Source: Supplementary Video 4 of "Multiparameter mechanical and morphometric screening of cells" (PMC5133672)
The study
The authors send suspended single cells through a microfluidic device (deformability cytometry). Inertial focusing lines the cells up before a junction, where an extensional flow applies a stretching force. High-speed, label-free microscopy images each cell, and automated analysis extracts 15 measures of size, deformation, timing and morphology, used to compare cell types and states.

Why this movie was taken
It illustrates the image analysis step, in which images are transformed between polar and Cartesian coordinates before measurements are made. No fluorescent marker is used; grey levels are image contrast. Left panel: the cell image. Right panel: apparently the same image unwrapped around the cell, probably with angle running horizontally and distance from the centre vertically (centre at the bottom). The thin white line is probably the software's trace of the cell border. The panel layout is inferred from the frames and text. Cell type, treatment, frame interval and scale are not stated; there are 33 frames.

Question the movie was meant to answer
How do the cell's shape and outline appear over the image series, and how does the automated border trace follow them?

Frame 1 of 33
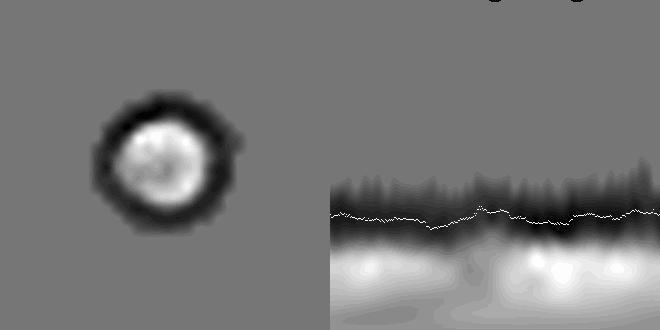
A single suspended cell is close to its rounded resting shape, as expected when no strong stretching force is acting on it. Without a substrate to pull on, a cell is typically rounded by tension in the actomyosin cortex beneath its membrane, while cytoplasm and nucleus add resistance to deformation. The assay probes that resistance: extensional flow at the junction pulls the cell out along one axis, and how far and how fast it yields reports its stiffness and viscosity. In this kind of device the stretch usually lasts microseconds, so the response should be mostly passive, too quick for the cell to rebuild its cytoskeleton.

Here the cell has a nearly circular outline, and in the unwrapped view its border trace stays almost level, meaning its radius varies little with angle. The shallow undulations could be slight asymmetry, imperfect centring or tracing noise. The trace runs within the dark rim, which is probably light refracted at the cell edge rather than the cortex itself. A small bump on the rim, which the trace largely ignores, could be a bleb, attached debris or a segmentation artefact. The uneven interior suggests internal structure, but without a label I cannot identify a nucleus. The cell is probably not yet stretched, though one frame cannot show that.

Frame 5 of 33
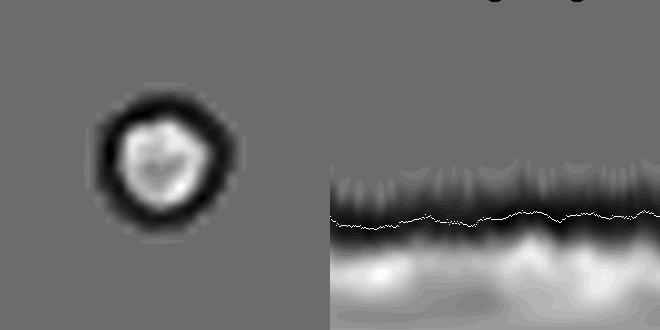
The cell still holds its rounded shape, so tension in its cortex and the resistance of its interior are probably not yet being tested by a strong stretching flow. Its outline stays nearly circular and its size hardly changes. A cell pulled along one axis should develop two long and two short radii, seen as paired crests and troughs around the unwrapped border. Here the trace keeps only shallow, irregular undulations that change between frames, so they look more like tracing noise or minor asymmetry than sustained deformation.

The bright interior does change, becoming more angular by frame 5. The cell may be turning slightly or shifting in focus, but its bright patches do not all move together around the cell, so simple in-plane rotation does not explain it.

The small bump from frame 1 is no longer distinct. Bleb retraction usually takes seconds or longer, so at high-speed imaging rates the bump more likely turned out of profile, detached as debris or was a segmentation artefact.

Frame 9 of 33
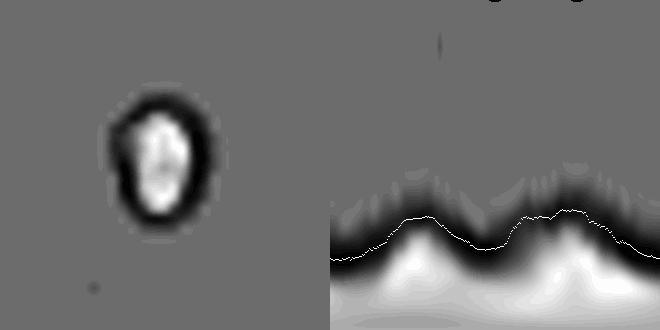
The cell is now yielding to a directional load, probably the extensional flow at the junction. It holds its near-round shape through frame 6, begins to distort around frame 7, and narrows steeply in frames 8 and 9. The border trace follows this closely, developing the two crests and two troughs expected of an elongated cell.

Most of the change is inward: the short radii fall by roughly a third while the long radii barely lengthen. Cells should lose little volume on such short timescales, so the displaced cytoplasm has probably moved along the viewing axis, where this projection cannot show it; tilt or a focus change could contribute.

One flank flattens first, by frame 8, and the opposite flank then draws in further, leaving a shoulder on the first side. That could reflect off-centre entry into uneven flow or a locally stiffer region. The interior narrows with the outline, so the strain appears to reach the cytoplasm as well as the cortex.

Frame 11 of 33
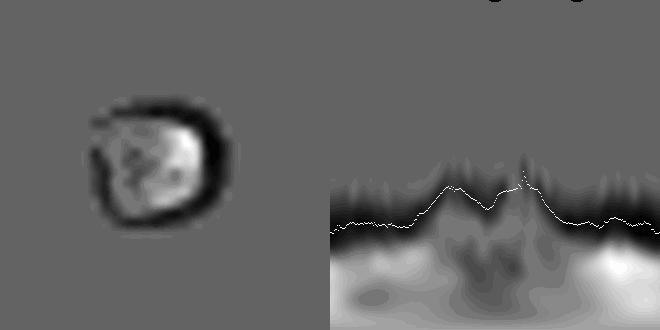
The cell loses its stretched shape within two frames by widening across its narrowed axis, its outer width growing by about 30%. The flank with the shoulder bulges outward first, in frame 10, while the opposite flank stays drawn in. By frame 11 that flank has widened too, and the long radii have shortened slightly. Elastic recoil of cortex and cytoplasm alone should return the cell toward a circle, but it becomes D-shaped, with two corners on the bulging side. Single cells in the study's companion recordings form the same D as they overshoot the junction's midline and are pushed back by the opposing stream, so a load that changes side is the likelier cause, probably with some recoil.

The shoulder sits where frame 10's highest crest and frame 11's sharp corner appear, so it was perhaps the start of this bulge rather than a locally stiffer region.

The bulging side turns grey and mottled, possibly cytoplasm shifting, a bleb-like protrusion or tilt. Its rim breaks at the corner, where the trace spikes; without visible leakage, this suggests lost edge contrast rather than membrane rupture.

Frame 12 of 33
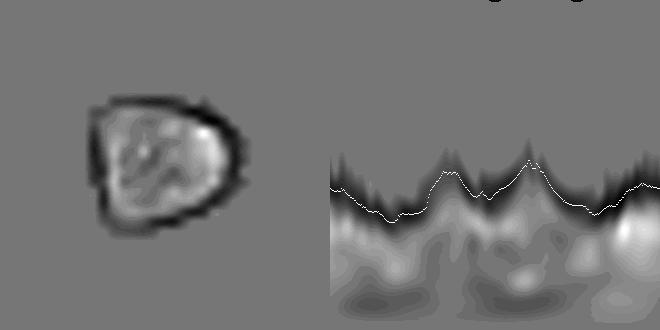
The cell now extends along the axis that was narrowed in frame 9. The flank opposite the bulge, still drawn in at frame 10, pushes out into a blunt tip while the other side stays flat, giving a bullet shape. The border trace shows this as a third crest: radius at the tip grows by roughly 40% in one frame, though some of that reflects a thinner dark rim, while the neighbouring sides barely change. A strongly damped cell recoiling on its own should approach a circle rather than overshoot it, so this weakens simple elastic recoil and favours a load that is changing direction, perhaps uneven because the cell is off-centre. Tumbling or tilt remains possible.

The rim has closed at the broken corner and the trace spike shrinks to a small notch, supporting lost edge contrast over rupture. Mottling now spreads through most of the interior, leaving the brightest patch near the tip; cytoplasm may be redistributing, but a focus change could also sharpen such texture.

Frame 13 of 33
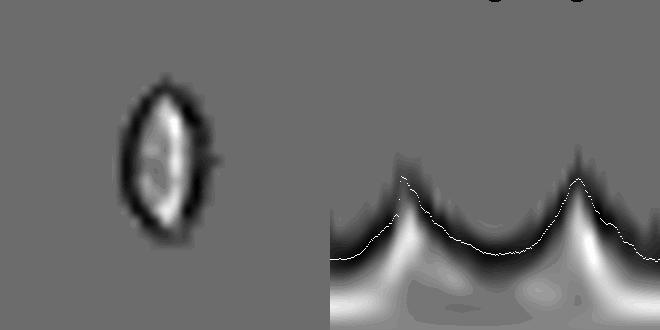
The cell is squeezed back onto the axis of frame 9 and is now drawn out nearly symmetrically. Its blunt tip and flat side are gone, leaving a pointed ellipse. The border trace shows two similar crests about half a turn apart: the short radii have fallen by nearly half while the cell's length grows by about a sixth, so unlike in frame 9 it clearly lengthens as well as narrows.

Lengthening does not offset narrowing, so the projected area shrinks by about a third; cytoplasm has probably moved along the viewing axis, or the cell has tilted. The mottling gives way to a bright band along one flank, perhaps light refracted by the curved body rather than an organelle.

So complete a reversal does not need a different cell. In the companion recordings, at 2 µs per frame, single cells overshoot the junction's midline and swing back and forth between the opposing streams, changing between blunt three-cornered shapes and slim ellipses in one or two frames. They are slimmest near the turning points. A similar swing probably acts here, although the view is re-centred on the cell and hides its motion. The trace jumps at one faint-edged tip, without visible leakage.

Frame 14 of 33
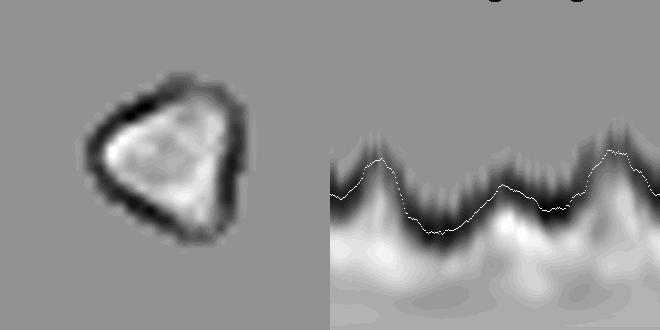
The cell is thrown into the mirror image of its frame 12 bullet: the tip now points to the opposite side, across the axis that had just been narrowed. One flank is drawn into a tip where a trough had been, its radius nearly doubling, while the other side becomes a nearly flat edge between two corners. The border trace shows this as three unequal crests, and the length stays about the same. Elastic recoil alone would shorten the long axis and round the cell. A tip that changes sides instead fits a cell swinging back across the midline, loaded first from one inlet and then from the other; turning of the cell remains possible.

The projected area grows by at least two-thirds. A cell cannot gain that much volume so quickly, so cytoplasm has probably returned from the viewing axis or the cell has turned.

The single bright flank band breaks into patches near the corners, and the background grey changes, but each frame's grey scale is stretched separately, so this alone says nothing about cell identity. The rim pales at both corners but stays closed.

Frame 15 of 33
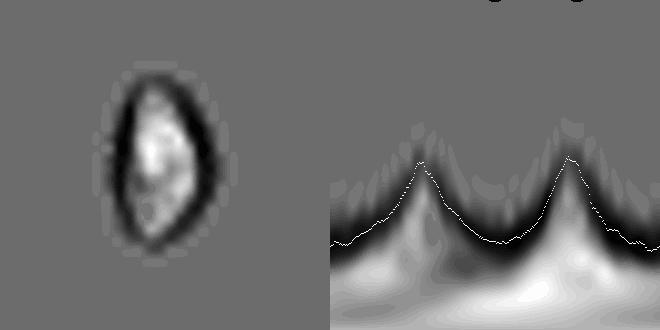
The cell is again squeezed across the axis that had bulged, turning the triangle of frame 14 back into an ellipse in a single frame. Outer width falls by about 30%, while length rises by about 5%, so narrowing dominates but the stretch also advances slightly. The border trace drops from three unequal crests to two similar ones, nearly half a turn apart, as expected for a roughly balanced extensional pull. Projected area falls by a quarter to a third, so cytoplasm has probably moved along the viewing axis, or the cell has turned.

Shape has now alternated between bullet or triangle and pointed ellipse from frame 12 to 15. That is what single cells in the companion recordings do as they swing about the junction's midline, slimmest near each turning point. It is driven deformation, so a free recovery rate should not be read from it.

The side that was flat in frame 14 is now slightly more bowed than the other, so the asymmetry is already changing sides. Bright material lies mainly along the cell's middle. The rim pales at both tips, but the trace stays continuous, with no sign of rupture.

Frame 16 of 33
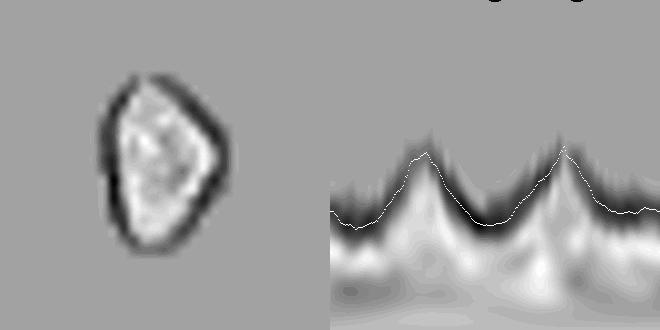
The cell widens again across its narrowed axis while staying about the same length, returning to a rounded triangle. It bulges on the side opposite frame 14's tip, so the asymmetry has reversed once more, as expected if the cell has swung across the midline and is now pressed from the other inlet. The bulging flank's radius rises by roughly 45%, while the opposite, flatter side gains only about 20%. On the border trace this lifts one trough into a shallow plateau with a weak third crest. The long radii grow by only about 5%, so this is not the simple rounding expected of elastic recoil.

The dark rim is thinner than in frame 15, so sharper focus probably accounts for part of the gain; the cell's outer edge widens by a little under a fifth, less than the trace.

Rim, interior texture and background change together with shape. Tilt and depth could alter the first two during a swing, and the background follows each frame's own grey scaling, so none of this requires a different cell. The rim fades open at one tip, where the trace scatters, but no contents visibly escape, again suggesting lost edge contrast rather than rupture.

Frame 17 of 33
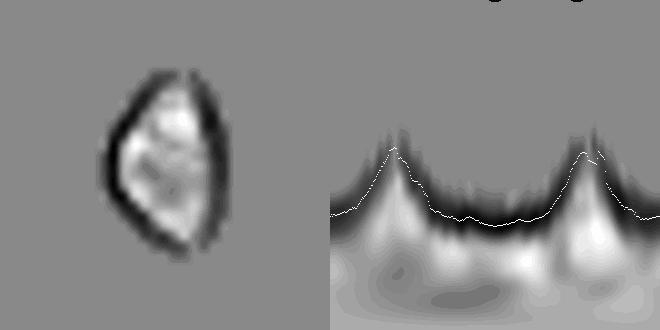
The cell keeps its stretch but reverses its asymmetry: the flank that bulged in frame 16 is now a gently curved side, while the formerly flatter flank forms the blunt corner. Length rises by only about 3% and width barely changes, so neither recoil nor a fresh squeeze explains this. On the border trace the two crests keep similar heights, but the wider gap between them switches sides, as expected when both tips shift toward the flatter flank.

The bulge has now changed sides between frames 12 and 14, 14 and 16, and 16 and 17. A load that alternates between the two inlets as the cell swings about the midline would do this, and single cells in the companion recordings show the same mirror-image switches. A half-turn about the long axis would look similar, but the interior patches are not a clear mirror of frame 16.

Beneath the swing the pull is winning: the cell is about a tenth longer than in frame 14. The rim fades at both tips and the trace steps inward at one, without visible leakage, still favouring lost edge contrast over membrane rupture.

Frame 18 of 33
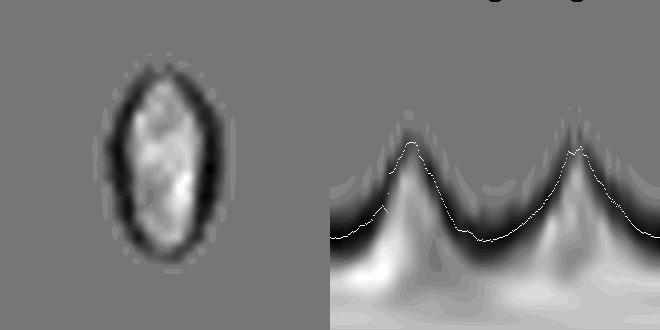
The cell returns to a nearly balanced stretch by narrowing from both sides: the blunt corner of frame 17 flattens into a smooth flank, leaving a slightly pointed ellipse. On the border trace the troughs fall by roughly 15 to 20%, the crests rise only about 3%, and their spacing becomes almost exactly half a turn, as expected when opposite ends are pulled evenly along one axis. This is the slim phase of the swing, with the bulge gone from both sides.

The outer edge narrows by about a tenth, less than the trace because the dark rim has thickened, so some of the apparent loss of width and area is probably optical. Cytoplasm moving along the viewing axis, or a turn of the cell, could explain the rest.

Length keeps creeping up, to about 15% above frame 14, so the cell is still yielding to the pull. The interior patches rearrange, with the brightest now along one flank, perhaps through a small change in tilt or depth. The rim has closed at one tip and nearly closed at the other. The trace jumps beside a tip where the rim is intact, a tracing error rather than membrane damage.

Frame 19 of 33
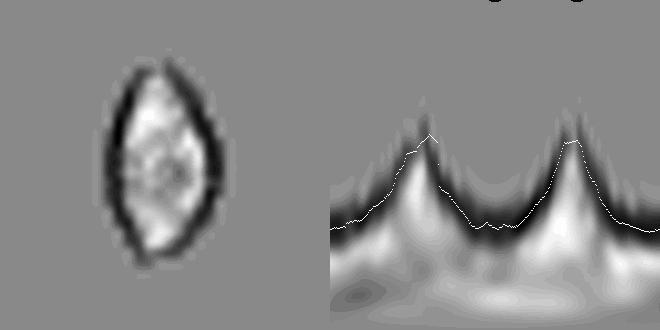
The cell lengthens by about 5% along the same axis, bringing the gain since frame 14 to about a fifth, so the extensional flow is still drawing it out. Its pull looks slightly less balanced than in frame 18. One tip shifts toward one flank, leaving that side straighter and the other more curved. On the border trace, the crests move from almost half a turn apart to about 0.45 of a turn. The curved side is opposite to the one that bulged in frame 17, so this is probably a weaker return of the side-to-side loading.

The trace's troughs rise by roughly 10 to 15% and its crests by about 4%, but the dark rim is thinner and the cell's outer width gains less than the trace. Much of the apparent widening is therefore probably optical rather than cytoplasm returning from the viewing axis.

The flank band gives way to bright patches near both tips and a mottled middle with a dark spot, which cannot be identified as a nucleus without a label. The rim opens at one tip, and the trace jumps at the shifted tip, but no contents visibly escape; lost edge contrast remains likelier than rupture.

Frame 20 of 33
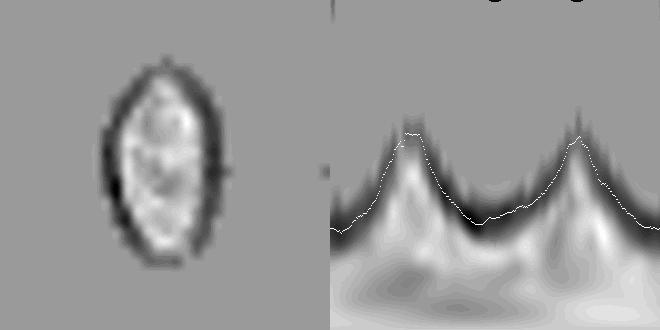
The cell reaches the broad phase of its swing while still lengthening slightly: length rises by about 3% and width by about 3 to 5%, with no sign of recoil. Since frame 14 it has become about a quarter longer in small steps, a steady yielding beneath the rapid changes of width. Its balance also changes. The tip that had shifted toward one flank lies opposite the other again, and the border-trace crests return to about half a turn apart.

Some asymmetry remains, with one tip blunter than the other and one flank tapering mainly toward the blunt end, which tilts one trough of the trace. These distortions are now much weaker than the triangles of frames 14 and 16, so the side-to-side swing appears to be dying down. In simulated rigid particles crossing such a junction, trajectory oscillations are likewise damped towards the outlet [PMC10372015].

The paler rim and rearranged interior patches could come from a small change in tilt or depth. The rim closes at the sharper tip but breaks beside the blunt one; without visible leakage, lost edge contrast remains likelier than rupture.

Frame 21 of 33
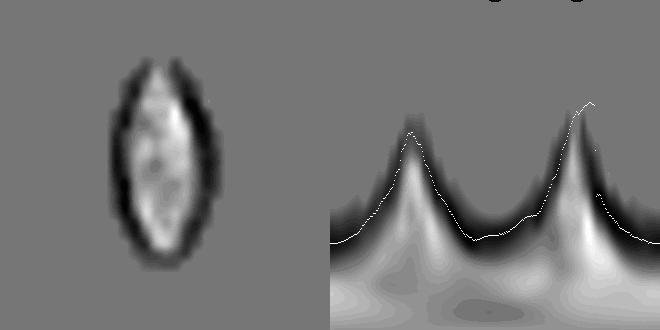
The cell stays under a nearly balanced stretch, with its tips still about half a turn apart, and becomes slimmer without clearly lengthening. Both troughs of the border trace fall by roughly 15%, while the crest at the formerly blunt tip keeps its height and sharpens. The outer edge also narrows by about a tenth and the interior by slightly more, with little change in rim thickness, so most of the narrowing is real rather than optical. Cytoplasm has probably shifted along the viewing axis, unless the cell turned.

Slim phases have now come at frames 15, 18 and 21, about every third frame, with broader phases between. Such regular spacing supports a load that pulses as the cell swings about the midline. In the companion recordings single cells are slimmest near each turning point and broader in mid-swing. One tilted trough persists from frame 20, hinting at a slight remaining asymmetry.

The rim closes beside the formerly blunt tip but opens at the other, where the trace overshoots the edge and then breaks. That crest is therefore not real lengthening, and without visible leakage rupture remains unlikely.

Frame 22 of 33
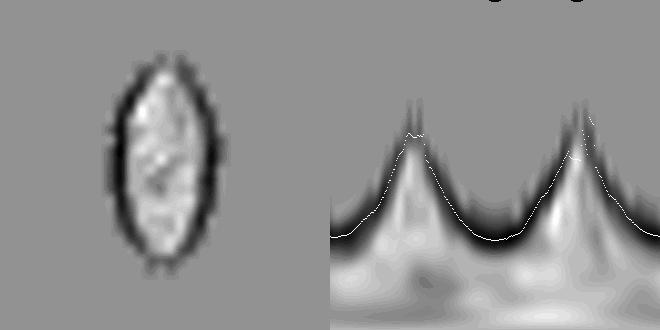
The cell stays stretched along the same axis with no clear recoil, and its flanks now yield more evenly. The tilted trough that persisted through frame 21 becomes a smooth, nearly symmetrical one, giving an almost regular ellipse with tips still about half a turn apart. That weakens my suggestion of a lasting shape or load asymmetry and fits a swing that is dying down.

Length is within a few percent of frame 21 but about 8% above frame 18, so the slow extension has continued. The shortest radii rise by only a few percent. The interior looks wider mainly because the dark rim thins inward, so there is little sign of cytoplasm returning from the viewing axis. The flank band gives way to finer mottling, probably through refocusing or slight turning.

The rim pales at both tips, and the trace falls inward and scatters at the one where it overshot before; this is not real shortening, and nothing visibly escapes. The fine serrations around the edge are probably pixel artefacts rather than membrane projections.

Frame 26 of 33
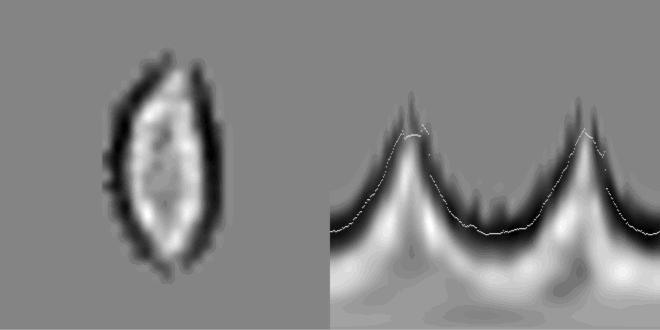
The cell holds its stretch with no sustained recoil: from frame 22 to 26 its tips stay about half a turn apart and its length wavers within a few percent, so the steady lengthening of earlier frames has nearly levelled off. Its width keeps pulsing, broadening in frame 23, slimming to a smooth, nearly even ellipse in frames 24 and 25, then widening again in frame 26. The broad phases at frames 20, 23 and 26 are three frames apart, so the residual swing about the midline probably continues at a steady rhythm. A relaxing cell would instead shorten and round up.

One flank now bows outward while the other is straighter, which fits a mild load from one side, or tilt. Bright material lines the rim around a greyer, mottled middle. That could suggest a distinct central region, but with a thicker dark rim, a defocus fringe is likelier than cytoplasm or a nucleus being displaced. The rim gapes at both tips and the trace breaks beside them, still without visible leakage.

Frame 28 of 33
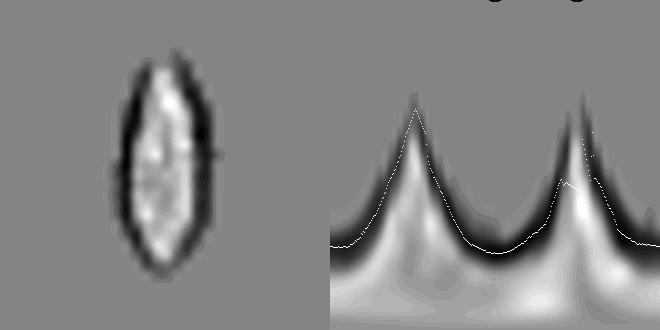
The cell narrows across its stretched axis without clearly lengthening, becoming one of the slimmer ellipses in this stretch. The narrowing spans two frames: the border-trace troughs dip slightly in frame 27 and further in frame 28, ending roughly 15 to 20% below frame 26. The outer edge narrows by more than a tenth with no obvious rim thickening, so this is less likely to be purely optical. Its length dips briefly in frame 27 and returns by frame 28. This is probably the next squeeze of the swing, which presses incompressible cytoplasm along the viewing axis; a turn of the cell could contribute.

The bowed flank from frame 26 straightens, and the tips stay about half a turn apart, so that mild imbalance was not sustained. The interior changes from a bright ring to a flank band to coarse patches, which supports defocus over a distinct central region.

One trace crest rises by about 10%, but because that tip's rim has closed, not because the cell extends. At the open opposite tip, the trace falls inward and scatters without visible leakage.

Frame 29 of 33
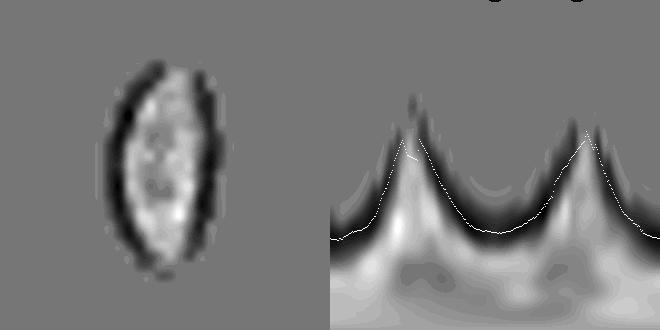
The cell widens across its stretched axis, undoing much of the narrowing seen in frame 28, but does not clearly round up. One flank bows outward, lifting its border-trace trough by about a quarter, while the straighter flank gains only about 10%. The outer edge and the interior both broaden by a little under a fifth, so rim thickness alone does not explain it. Elastic recoil should also shorten the cell, yet its visible length falls by only about 5%. The broad phase again comes three frames after the last, at frames 20, 23, 26 and 29, so a residual side-to-side swing, with cytoplasm returning from the viewing axis, fits better than relaxation; slight turning may contribute.

The tips sit slightly nearer each other around the straighter side, so the mild imbalance of frame 26 reappears, and a grey mottled centre again lies between brighter patches near the rim. Since this pattern comes and goes, it still cannot be assigned to a nucleus.

The rim opens at the previously closed tip, where the trace drops inward, exaggerating any shortening. At the other, the trace now bridges the gap, raising that crest without real lengthening. No contents visibly escape.

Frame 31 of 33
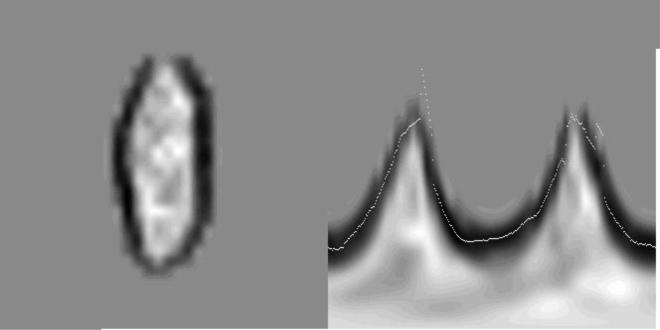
The cell narrows again across its stretched axis, reversing the widening of frame 29 without lengthening. Its outer width holds in frame 30, then falls by a little over a tenth in frame 31. The interior narrows similarly and the dark rim does not thicken, so optics alone do not explain it. This slim phase follows frame 28 by three frames, as the swing's rhythm predicts; cytoplasm is probably displaced along the viewing axis, with slight turning possible.

The mild imbalance also switches sides: by frame 30 the tips lie slightly nearer each other around the flank that had bowed outward. That flank now tapers mainly toward one tip, tilting its border-trace trough. A change of side between frames 29 and 30 fits a small remaining oscillation of the load. The grey centre gives way to coarse bright patches, again not a stable nucleus.

Both trace crests rise by roughly a tenth while the outer length hardly changes, so this is mostly not real extension. The trace overshoots the closed tip and breaks near the open one; nothing visibly escapes.

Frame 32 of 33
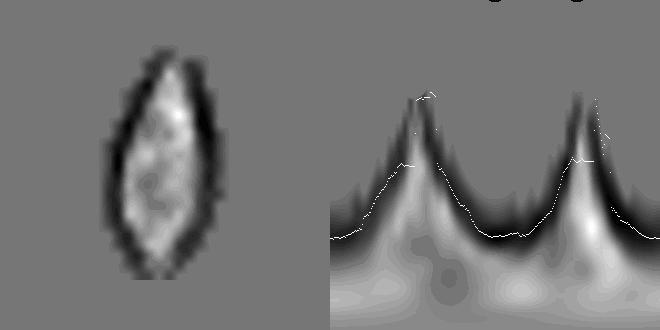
The cell remains stretched along the same axis but broadens across it and takes on a more pointed, lens-like shape. Its outer width grows by about a sixth, while the border-trace troughs rise by less than 10%, so a broader, blurrier rim accounts for part of the gain. Elastic recoil should shorten and blunt the cell, yet its visible length rises by about 5%. This is the next broad phase, three frames after the last, so the residual swing with cytoplasm returning from the viewing axis remains the likeliest cause.

One tip is cut off along a straight line, so the cell has probably reached the edge of the recorded view. In the companion recordings, single cells leave this way, end first along their stretched axis and at right angles to the channel that brought them in. The cell is therefore probably being carried out of the junction while still extended.

The tilted trough evens out and the tips lie almost half a turn apart. A dark spot reappears in a greyer interior, still not identifiable as a nucleus. The rim is open at the clipped tip and broken beside the other. The trace cuts inward across both, leaving stray fragments farther out: a tracing failure rather than real shortening, with no visible leakage.

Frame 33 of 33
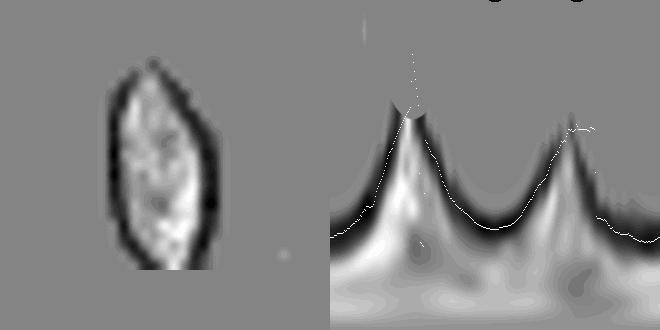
The cell ends the series still stretched, with no return to its round resting shape, and is probably leaving the junction along its stretched axis: more of the leading end is cut off by the edge of the view than in frame 32. Each flank now tapers mainly toward a different tip, turning frame 32's lens into a slanted ellipse, while the tips stay nearly half a turn apart. A shearing component in the flow or a slight turn could produce this. The outer width barely changes, and the interior looks slightly wider mainly because the rim is thinner and sharper, so there is little sign of cytoplasm returning.

The unclipped tip lies about a tenth nearer the centre, but with the other end cut off, recoil cannot be inferred. The border trace nonetheless rises at the unclipped tip because it reaches the closing rim; at the clipped end it runs past the cut into empty background.

Across the series the cell has become roughly one and a half times its starting length, mostly between frames 12 and 23, while swinging in width and side-to-side asymmetry. The trace follows the flanks well but often fails at faint or cut tips. Because the cell never relaxes in view, the frames show extension clearly but give no recovery rate.

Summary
A suspended cell is typically rounded by cortical tension, while its cytoplasm and nucleus also resist deformation. Extensional flow pulls it along one axis, and its strain reports mainly passive stiffness and viscosity. The frame interval is not stated, so times are frame numbers; companion recordings of the study run at 2 µs per frame.

The cell stays nearly round through frame 6, begins to distort around frame 7 and narrows in frames 8 and 9. In frames 10 to 12 it bulges into D-like and bullet shapes instead of returning to a circle. From frame 12 to 17 it changes between slim ellipses and rounded triangles whose bulge switches sides. Beneath these swings it lengthens by about a quarter from frame 14 to 20, then nearly levels off at about one and a half times its starting length. From frame 18 its width still pulses, about every three frames, with weaker asymmetry. In frames 32 and 33 one tip is cut off, probably as the cell leaves the recorded view. It never rounds up, and no leakage is visible.

Single cells in the companion recordings overshoot the junction's midline, swing back and forth, and make the same shape changes. One swinging cell is therefore the likeliest reading, although this view is re-centred and hides its motion. Changes in background grey come from scaling each frame separately.

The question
The movie answers this clearly for outline and tracing, but only partly for mechanics. The cell appears round in frames 1 to 6, asymmetric in frames 10 to 12, 14, 16 and 17, and elongated in frames 13 and 15 and from frame 18 onward. The border trace changes from nearly level (frame 1) to two crests about half a turn apart (frames 13 and 18), with three crests for triangles (frame 14). It follows the flanks well but breaks or jumps where the rim pales at the tips (frames 26 and 32), and leaves the cropped cell in frame 33. Extension can be followed, but no relaxation occurs in view, so a recovery rate cannot be read.

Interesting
First, the bulge switches sides (frames 12, 14, 16 and 17) and the width then pulses about every three frames while the asymmetry fades. This could be a damped swing between the opposing streams; how much damping comes from the flow and how much from the cell is unknown. Confidence is high for the shapes, moderate for the swing. Tracking position with shape, using stiffness-matched gel particles and actin-disrupted cells, would separate these.

Second, the late cell looks larger in projection: length times width in frame 26 is about a quarter above frame 1. At constant volume it would have to be flattened along the viewing axis. Confidence is moderate for the size difference, low for flattening, because rim optics also change. Imaging from two directions would test this.

Third, a greyer centre between brighter margins comes and goes (clearest in frame 26). It could be a nucleus resisting strain, though defocus is likelier; confidence is low. A DNA dye with controlled focus, then comparison with lamin-depleted cells, would test it.

